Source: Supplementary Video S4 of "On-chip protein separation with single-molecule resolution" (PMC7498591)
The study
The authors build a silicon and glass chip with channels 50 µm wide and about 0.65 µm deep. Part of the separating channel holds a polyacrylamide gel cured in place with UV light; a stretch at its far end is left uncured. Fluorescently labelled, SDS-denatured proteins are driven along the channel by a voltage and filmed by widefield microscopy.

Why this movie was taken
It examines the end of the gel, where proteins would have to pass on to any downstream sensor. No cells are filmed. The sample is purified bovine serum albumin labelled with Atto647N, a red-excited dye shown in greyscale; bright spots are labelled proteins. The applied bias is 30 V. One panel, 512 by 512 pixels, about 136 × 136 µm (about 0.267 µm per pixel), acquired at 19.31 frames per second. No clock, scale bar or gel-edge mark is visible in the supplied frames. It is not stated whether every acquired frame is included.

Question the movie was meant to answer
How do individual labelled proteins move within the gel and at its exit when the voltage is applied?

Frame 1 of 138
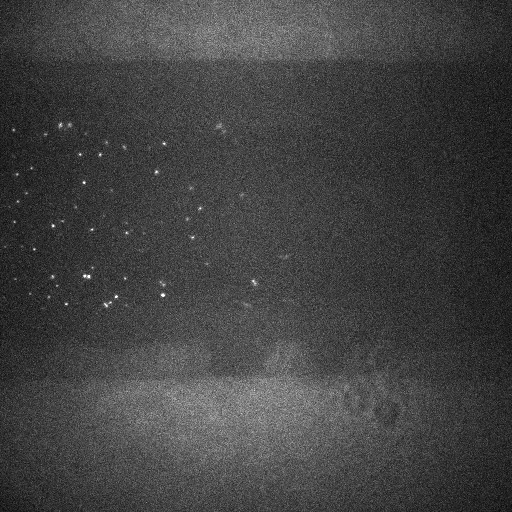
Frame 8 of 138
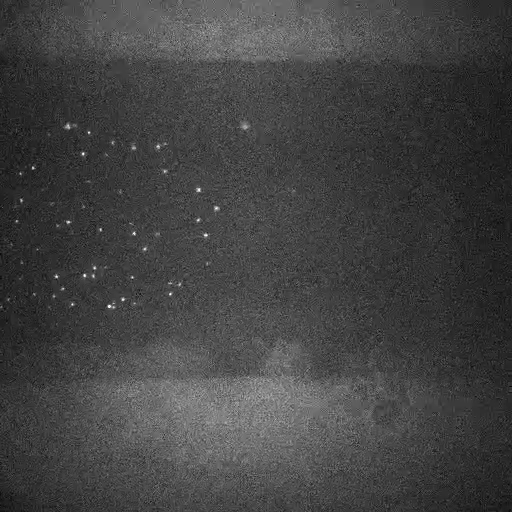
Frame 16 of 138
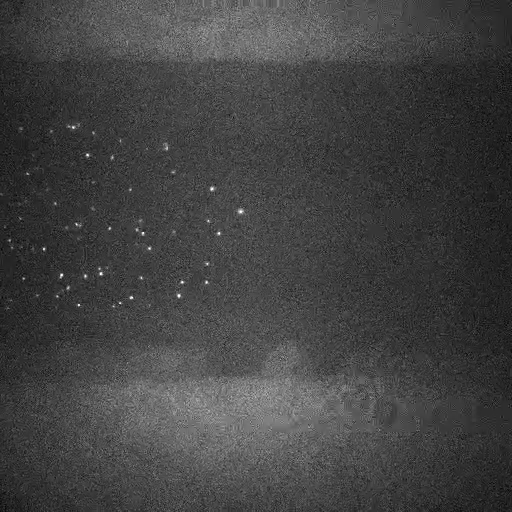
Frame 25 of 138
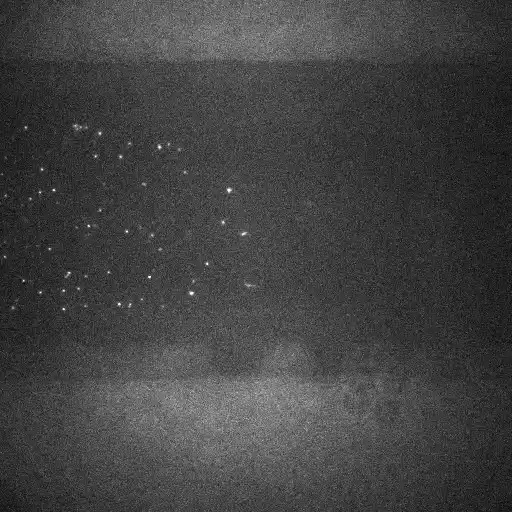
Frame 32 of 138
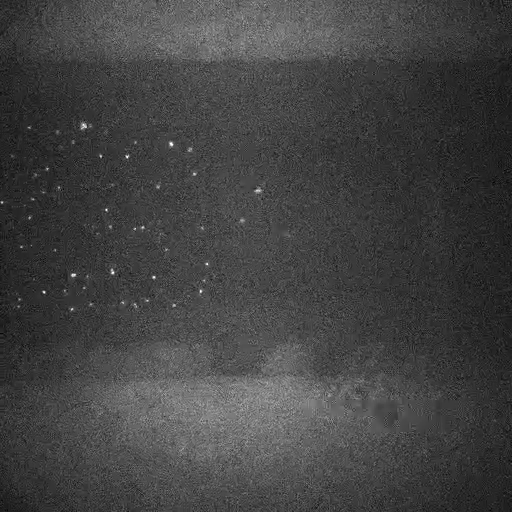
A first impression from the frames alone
The gel exit is a graded zone tens of micrometres long, not a sharp edge. Seen: proteins creep about 3 µm/s deep in the gel and quicken continuously, through about 0.7, 1.5, 2 and 4 µm per frame. One reached 7–8 µm per frame (about 140–150 µm/s) before it was lost. Most passed a given speed at nearly the same distance along the channel on both sides and throughout the movie, with no pile-up. Established: looser polyacrylamide sieves less. Inference: UV curing probably left a long gradient of crosslinking, for example through light spread, monomer diffusion or oxygen inhibition. For a downstream sensor this means proteins arrive stretched out in time and space, even where the gel is meant to stop. A field or flow that changes along the channel is not excluded.

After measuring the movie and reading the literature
Proteins leave the gel through a gradual ramp
In one movie, single proteins reaching the end of a light-cured gel did not burst across a sharp edge but sped up smoothly over about 50 micrometres, and their sideways jiggling grew too, so the gel's resistance most likely fades gradually there.

Proteins leaving this gel do not jump from slow to fast. Deep in the gel, labelled BSA creeps at about 3 µm/s. From about 25 µm into the view it quickens, reaching about 5 µm/s at 35 µm, 11 at 56 µm, 26 at 67 µm and 36 at 72 µm. Beyond that molecules become faint streaks; sparse pairs suggest 60-120 µm/s. All 24 of 24 molecules followed across the exit zone sped up gradually, e-fold every 12.9 µm. Near the exit the profile holds through the movie and across the channel; further back it is more scattered. Molecules pass at a nearly constant 4.5-5.3 per second, so there is no pile-up. A synthetic sharp edge given to the same tracker produced no ramp.

Is it the gel, or the force? No gel map, zero-voltage or no-gel control exists, but the movie holds a partial test. A molecule in looser gel should drift and diffuse faster; one pulled harder through the same gel should only drift faster. Sideways diffusion rises from 0.16 to about 0.9 µm²/s, while synthetic movies with constant diffusion stayed flat. Falling friction is therefore the likely main cause. The match is incomplete: diffusion rises 5.5-fold, speed 12-fold, less than strict proportionality predicts. Proteins before the gel in Video S2 also move at only about half the speed seen past the exit. A twofold part could be field, or failure of simple Einstein scaling in gels.

Why friction falls is untested. A polymer or crosslink gradient is simplest; a gel thinning through the channel depth, or loose polymer past the network, would look the same. The gel entrance in Video S2 slows proteins smoothly over tens of µm. Mid-gel, Video S3 shows no acceleration but a mild slowing, about twofold over 100 µm, so the gel is not a perfectly uniform baseline.

The paper reports the acceleration as two states divided by a dashed line. That line sits inside the ramp, at slightly different places in two panels, and the histograms plot nothing between about 10 and 88 µm/s. The quoted 1.46 µm/s disagrees with its own histogram and with mine, so '70-fold' looks nearer 35-fold.

Graded polyacrylamide edges are known: oxygen inhibition alone can give a layer of about 50 µm (PMC10510045). This is a new case of a known kind, from one chip, useful to anyone placing a sensor after such a gel. A fluorescent-monomer gel map and an oxygen-free cure would test the cause.

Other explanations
1. Field or flow varying along the channel (silicon leakage, conductivity step, electro-osmosis). For: authors state silicon leakage; v/D is not constant; about 57 µm/s upstream against about 119 downstream. Against: lateral diffusion rises about 5.5x while constant-diffusion synthetics stay flat; incompressible flow in a constant section cannot speed up (established). About 12% as main cause; a contribution up to 2x not excluded.
2. Sharp edge smeared by tracking, exposure or averaging. Against: synthetic sharp edge stays flat; 24 of 24 single tracks ramp. Under 3%.
3. Voltage changing with time. Against: same near-exit profile in all thirds. Under 2%. The small slowing with time at 100-140 px is unexplained.
4. Gel thinning over the 0.65 µm depth, a frayed or swollen end, or loose linear polymer past the network: same rise in speed and diffusion; depth not resolved. About 20% (a form of falling resistance).
5. Molecules unsticking from walls. Against: similar positions for all and conserved flux. About 3%.
6. Ordinary inhomogeneity: S3 speed falls from about 12-15 to 6-8 µm/s over about 100 µm, opposite direction. Far smaller than the ramp, but it means the gel is not a uniform baseline.

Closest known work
Nearest: PMC10510045 (opened, passages read): oxygen inhibition gives polyacrylamide a surface layer of graded polymer concentration, modelled at about 50 µm in 20% oxygen and 10 µm in low oxygen. Same: material, length scale, graded edge. Differs: APS/TEMED cast bulk gel, mechanics and model, no protein transport.
PMC6318686 (opened, passages read): photopatterned PNIPAAm features depart from the mask through oxygen quenching and scattering at the mask boundary. No edge profile, different gel.
PMC8701177 (search abstract only): polyacrylamide cured on chip at 365 nm with apparently the same initiator.
PMC7498591: source, opened.
Left as new: a speed and diffusion profile of single proteins across a photocured gel exit. Searches covered open papers only; the older on-chip gel literature was not retrieved.

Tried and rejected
Sharp-edge, constant-diffusion and proportional-diffusion synthetics; neither diffusion model matches exactly, the data lying between them at the far end. S3/S1 velocimetry returned nothing at first, rerun lighter. S1 as no-gel reference rejected: near-zero scattered matches at a junction. S3 as a uniform control weakened: it has its own mild slowing. Ensemble correlation beyond 300 px weak, with zero-shift peaks; far-zone detections 81 against 22 in the inverted null, so about a quarter may be noise. S2 velocimetry uses 40-px windows on a dense plug in 5 µm/s steps: supports gradation, not an exact width.

